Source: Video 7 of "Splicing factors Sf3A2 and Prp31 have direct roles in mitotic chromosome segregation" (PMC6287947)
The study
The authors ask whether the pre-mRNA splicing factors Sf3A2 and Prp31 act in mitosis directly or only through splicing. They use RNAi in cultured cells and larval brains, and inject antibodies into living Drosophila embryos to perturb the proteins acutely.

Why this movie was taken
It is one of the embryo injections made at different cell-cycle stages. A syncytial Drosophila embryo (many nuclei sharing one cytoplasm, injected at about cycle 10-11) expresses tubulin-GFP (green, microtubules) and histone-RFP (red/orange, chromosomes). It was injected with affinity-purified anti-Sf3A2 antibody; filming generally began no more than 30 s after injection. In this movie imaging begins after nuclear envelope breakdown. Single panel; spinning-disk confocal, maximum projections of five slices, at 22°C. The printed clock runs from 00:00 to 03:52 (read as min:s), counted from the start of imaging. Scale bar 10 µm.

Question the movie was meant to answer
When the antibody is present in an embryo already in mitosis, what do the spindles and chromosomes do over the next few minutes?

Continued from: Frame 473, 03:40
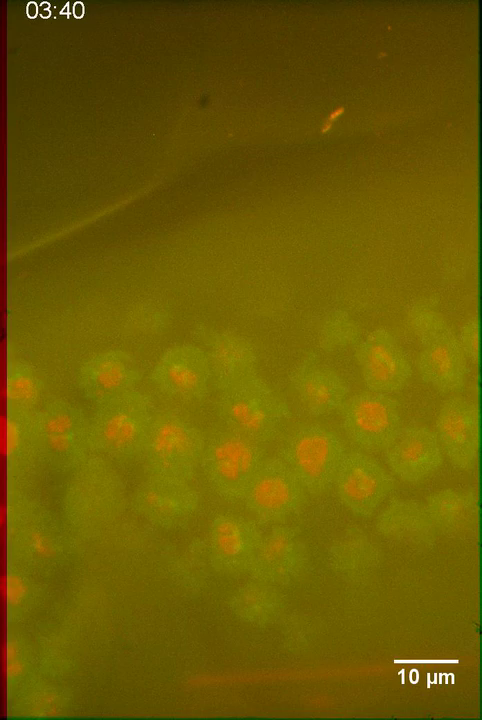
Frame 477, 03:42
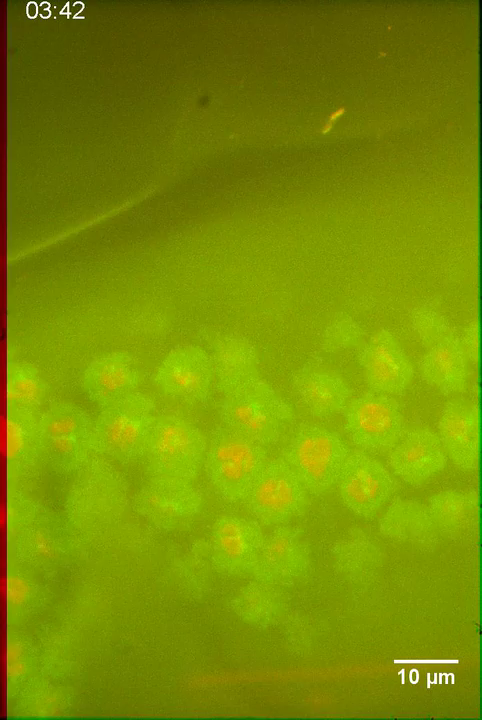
The embryo stays in early interphase, with no step in the cycle over these two seconds. Tubulin-GFP returns to the halos, cytoplasm and area outside the embryo together, so the dimming at 03:40 was again acquisition or display, and the astral arrays reappear with the same scalloped edges.

With both markers readable, bright tubulin lies across or within the chromatin outlines of several nuclei: in the split central nucleus's cleft, as a streak over an upper-right one, and over the waist of a lower one. Smaller foci also sit beside the notch of the deeply lobed central nucleus. In other syncytial embryos centrosomes sit on the surface-facing side of the nuclei, so in these projections many clefts probably mark centrosomes and their microtubules overlying or indenting the nucleus. The teardrop nucleus, whose shallow notch has no such focus, is the exception. The thin histone-RFP tail on the ragged left-hand nucleus is no longer clear, so a stray fragment there is uncertain.

Nuclei drift together by about 0.3–0.6 µm, more on the left, as before.

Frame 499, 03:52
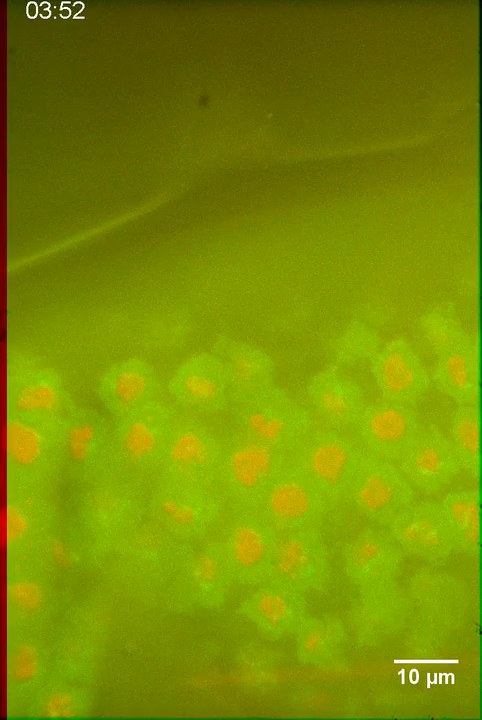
The embryo ends the movie in early interphase, with chromatin decondensed and no sign of the next mitosis. Between about 03:44 and 03:48 the focus moves relative to the embryo, so the sudden filling-out of nuclei is a change of depth, not rapid repair. Tubulin foci leave the chromatin outlines as clefts fill, and well-focused nuclei now appear as voids in the cytoplasmic tubulin, which fits closed envelopes that exclude it. The teardrop nucleus looks rounder and the deeply lobed central one keeps only a side notch, so many clefts were probably shallow centrosomal indentations, and I overread them as possible missegregation. The same refocus brightens the chromatin between that lobed nucleus and its split sister, whose centres lie only about 6–7 µm apart. This pair probably stays joined to the end, and its earlier fading was partly focus. The left-edge mass also remains lobed.

Histone-RFP now appears inside several lower halos that seemed empty, confirming that those centred on nuclei outside the slices.

Overall, this antibody-exposed embryo kept bipolar spindles and left mitosis, but many chromatids separated through thick bridges that thinned only after the spindles had dispersed, and at least one pair never clearly parted. Without a matched control antibody, the movie alone cannot assign that fault to Sf3A2.

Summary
Syncytial nuclei divide almost together because they share cytoplasmic cell-cycle regulators, while each spindle moves its own chromosomes. At 00:00 bipolar spindles about 12 µm long already held condensed chromosomes in ragged equatorial bands. Until about 01:00 some chromosomes congressed, but alignment stayed uneven. Chromatin then stretched along the spindles, opening first in a left-hand nucleus from about 00:50–01:00 and in most others by 01:30, as in a spreading anaphase onset. Masses gathered toward opposite poles by about 01:46, yet thick chromatin still joined many pairs at 02:02. The embryo left mitosis anyway: spindle bundles faded between 02:02 and 02:18 without forming a central spindle, chromatin decondensed, and paired centrosomes were visible while several daughters remained joined. Most visible bridges then thinned and disappeared by about 03:35, but one broad pair probably stayed joined to the end. Interphase tubulin halos surrounded decondensed nuclei to 03:52, a few still lobed. Cytoplasmic flow and focus shifts hid the fate of many nuclei.

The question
With antibody present, the spindles stay bipolar and pull chromosomes poleward. Chromosomes align imperfectly (00:00–01:00), enter anaphase without a lasting arrest (about 01:00–01:46), and separate through extensive bridges (02:02–03:02), most of which later clear. Because filming starts after nuclear envelope breakdown, any earlier delay cannot be measured. In the study's mock-injected embryo, sister sets part within about 25–45 seconds of first stretching, leaving at most thin threads, and bright midzone bundles persist between daughters; spindle elongation is similar, about 2–3 µm. Thick bridges and the missing central spindle are therefore the clear differences, while overlap in early anaphase and late thin threads are not. The comparison is one embryo with more widely spaced, longer spindles. Onset within minutes, in an embryo relying mainly on maternal products, makes failed splicing an unlikely explanation and favours a direct mitotic role. However, antibody binding is not shown, and off-target binding, injection damage or phototoxicity could contribute. Kinetochore attachment and final chromosome content are not visible.

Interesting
1. Anaphase begins in close succession across the field despite ragged alignment. The spindle checkpoint may be satisfied, weak or bypassed. The timing is clear, the cause uncertain. Imaging Mad2 or BubR1 and cyclin B, with colchicine as a checkpoint test, could distinguish these.

2. Spindle bundles disperse without a central spindle. Chromatin bridging the equator may block midzone bundling, or midzone assembly may itself depend on the blocked protein. I am confident of the absence in focused pairs, not of the reason. Imaging a midzone marker such as Fascetto or Pavarotti, and comparing bridges made by blocking topoisomerase II, would separate these.

3. Most bridges clear after the bundles disappear, while centrosomes pair and tubulin halos grow around joined or lobed chromatin, so the cytoplasmic and centrosome cycles probably run independently of chromosome separation. Chromatin may retract, decatenate or break as envelopes re-form. I am moderately confident of the clearing, since focus shifts could hide threads, but not of the mechanism. Full-depth imaging with a lamin marker, γH2Av and chromosome-specific FISH, followed into the next mitosis beside control-injected embryos, would show what is inherited.

